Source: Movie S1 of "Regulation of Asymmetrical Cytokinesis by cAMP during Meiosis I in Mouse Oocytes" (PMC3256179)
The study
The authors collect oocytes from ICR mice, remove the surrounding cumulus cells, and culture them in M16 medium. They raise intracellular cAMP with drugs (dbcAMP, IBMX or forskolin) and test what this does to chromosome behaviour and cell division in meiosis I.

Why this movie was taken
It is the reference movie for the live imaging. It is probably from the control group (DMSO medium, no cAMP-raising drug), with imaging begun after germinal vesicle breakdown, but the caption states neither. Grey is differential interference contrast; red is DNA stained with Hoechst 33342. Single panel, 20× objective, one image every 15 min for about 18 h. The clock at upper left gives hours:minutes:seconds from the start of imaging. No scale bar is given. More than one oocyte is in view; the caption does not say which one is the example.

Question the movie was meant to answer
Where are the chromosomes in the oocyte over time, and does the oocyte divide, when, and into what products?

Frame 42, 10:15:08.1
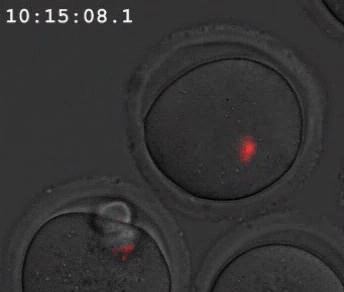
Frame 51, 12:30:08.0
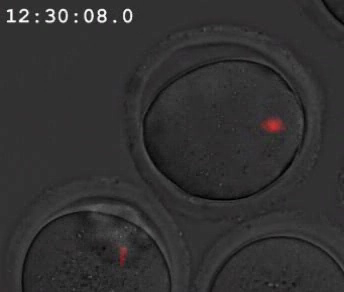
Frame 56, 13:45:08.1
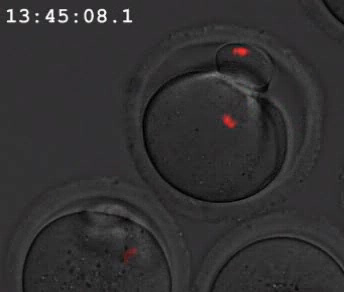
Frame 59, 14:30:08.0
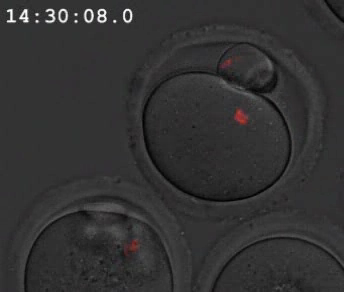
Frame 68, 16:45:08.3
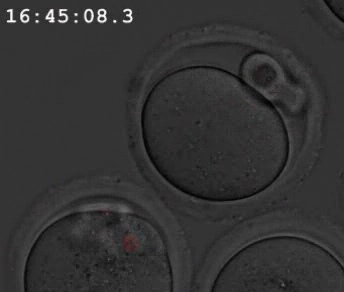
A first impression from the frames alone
The cortical patch facing the chromosomes may be abandoned as the polar body site and briefly fold as a second protrusion. Seen: at 12:30-12:45 the cortex nearest the DNA mass bulges between two shoulders. At 13:15 this stretch flattens and draws away from the zona. At 13:45 the polar body is pinched off further round, roughly 50 degrees from where the chromosomes faced. The egg flank near the earlier shouldered stretch then shows a large crescent fold bounded by a dark furrow, and this is gone by about 14:00. Established: chromatin near the cortex induces an actomyosin cap, and cytokinesis normally uses that cap. Inference: the homologues may have separated roughly along the cortex, so two neighbouring patches may have competed. One became the polar body and the other contracted and relaxed. This would resemble symmetry breaking from a parallel spindle, as in meiosis II, but in meiosis I. The notes treated the fold only as general contraction beside the neck.

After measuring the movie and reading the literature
Chromosomes split sideways before first polar body forms
In one mouse egg the chromosomes slid along the egg's edge, split roughly sideways to it and were pinched off further round, while the stretch of edge they had first faced sank in, bulged in a single image and relaxed.

What cannot be tested comes first. The reading needs the spindle, actin and a marked cortex in 3D. None is available, and granule tracking, the one check for egg turning, fails from 13:00 to 14:15. Everything below on cause is inference from one egg.

A mouse oocyte makes its polar body where chromosomes near the cortex have built an actin-rich cap (established). The first reader proposed that this egg gave up its first cap, which then folded briefly as a failed second protrusion.

Most of the sequence is in the pixels. The cortex bulges over the DNA between two shoulders until 13:00. At 13:15 the DNA lies in two clusters along the cortex and the adjacent cortex has sunk in. The polar body is present at 13:30, about 50 degrees from where the DNA lay at 13:00. At 13:45 only, the flank beside the neck bulges: its outer edge is several pixels further out than before and after at 15 degrees, but not at -15 degrees.

One measurement changes the story. The chromatin had been sliding round the egg for over two hours, by 58 degrees, while the granules stayed put. The polar body lies further along that path and starts near the cap's leading edge. The site was less abandoned than overtaken.

Of four other movies, one repeats the broader sequence. In treated oocyte S5 the DNA drifts 34 degrees, splits along the cortex, the leading set enters the polar body and the trailing lobe vanishes within 15 minutes. S3 shows little drift and one polar body without a second lobe. The exact fold repeats in none. In this egg it comes after the neck and holds no DNA, unlike the S5 lobe, so two protrusions competing at once is not shown.

I favour an oblique or parallel anaphase I spindle that turned (about 60%); that the fold is the collapsing trailing cap is about 40%. Squeezing beside the neck is about as likely for the fold alone, and turning of the egg is not excluded.

The paper's 'Normal' control in Fig. 5A shows the same sideways split beside a flattened cortex, unremarked, and its text reports two treated oocytes with double furrows. Fig. S2A shows a normal division without a fold. Non-perpendicular meiosis I spindles that still yield a small polar body are published (PMC6168559), as is collapse of the losing protrusion in meiosis II (PMC8448345). What is left as new is one late DNA-free fold, in one frame of one egg.

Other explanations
(a) Ordinary contraction or pressure beside the closing neck, unrelated to the old cap: about 20% as the whole story, and about as likely as cap collapse for the fold alone. For: the fold abuts the neck, follows it and lacks DNA; the neighbour egg changes shape during its division; treated eggs in Fig. S2B,D carry folds and blebs near the furrow. Against: one-sided, and on the old cap arc. (b) The egg turned or tilted, so the polar body came from the original cap and the crescent is an out-of-plane edge: about 17%. For: granules decorrelate in just these frames. Against: bulge is local and reversible in 30 min; some patches still match at zero shift at 53-54 (0.63) and 55-56 (0.58). Not excluded. (c) Imaging artefact, focus or stage jump: about 3%. Neighbour texture stays in place.

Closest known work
Nearest: PMC6168559 (opened, passages only). Same: untreated mouse oocytes in meiosis I, some with non-perpendicular cortical spindles at anaphase onset; with migration and protrusion these still divide very unequally (Fig. 8d,f); it cites an earlier claim of a parallel spindle in meiosis I that then rotates. Differs: the passages read do not describe a brief fold of the trailing cap beside a finished neck, nor the long drift. PMC8448345 (opened, passages only): meiosis II, protrusions over both DNA clusters, one becomes the polar body, the other collapses late in rotation; differs in stage and in DNA lying under both. PMC3179692 (opened, passages only): meiosis II, cap protrusion plus unilateral midzone furrow help turn the spindle. PMC7341875 and PMC3690527: openings of abstracts only. Left as new: only the late DNA-free fold in meiosis I, 1 frame of 1 egg.

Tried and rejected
Polar cross-correlation of granules for egg rotation: works over frames 40-53 and 58-61, fails over 53-58, so the refuting test is inconclusive. Local patch matching with a neighbour-egg control: rules out a stage or focus jump but does not recover rotation. Automatic outermost-minimum outline locked on to the zona at many angles and was discarded; raw radial profiles used instead. DNA under the fold: none detected. Drift in other oocytes: present in S5, absent in S3. Simultaneous two-protrusion competition in S1: rejected, no second bump at 13:15-13:30. Literature searches for two protrusions, rotation or drift in meiosis I gave no paper describing this late fold.

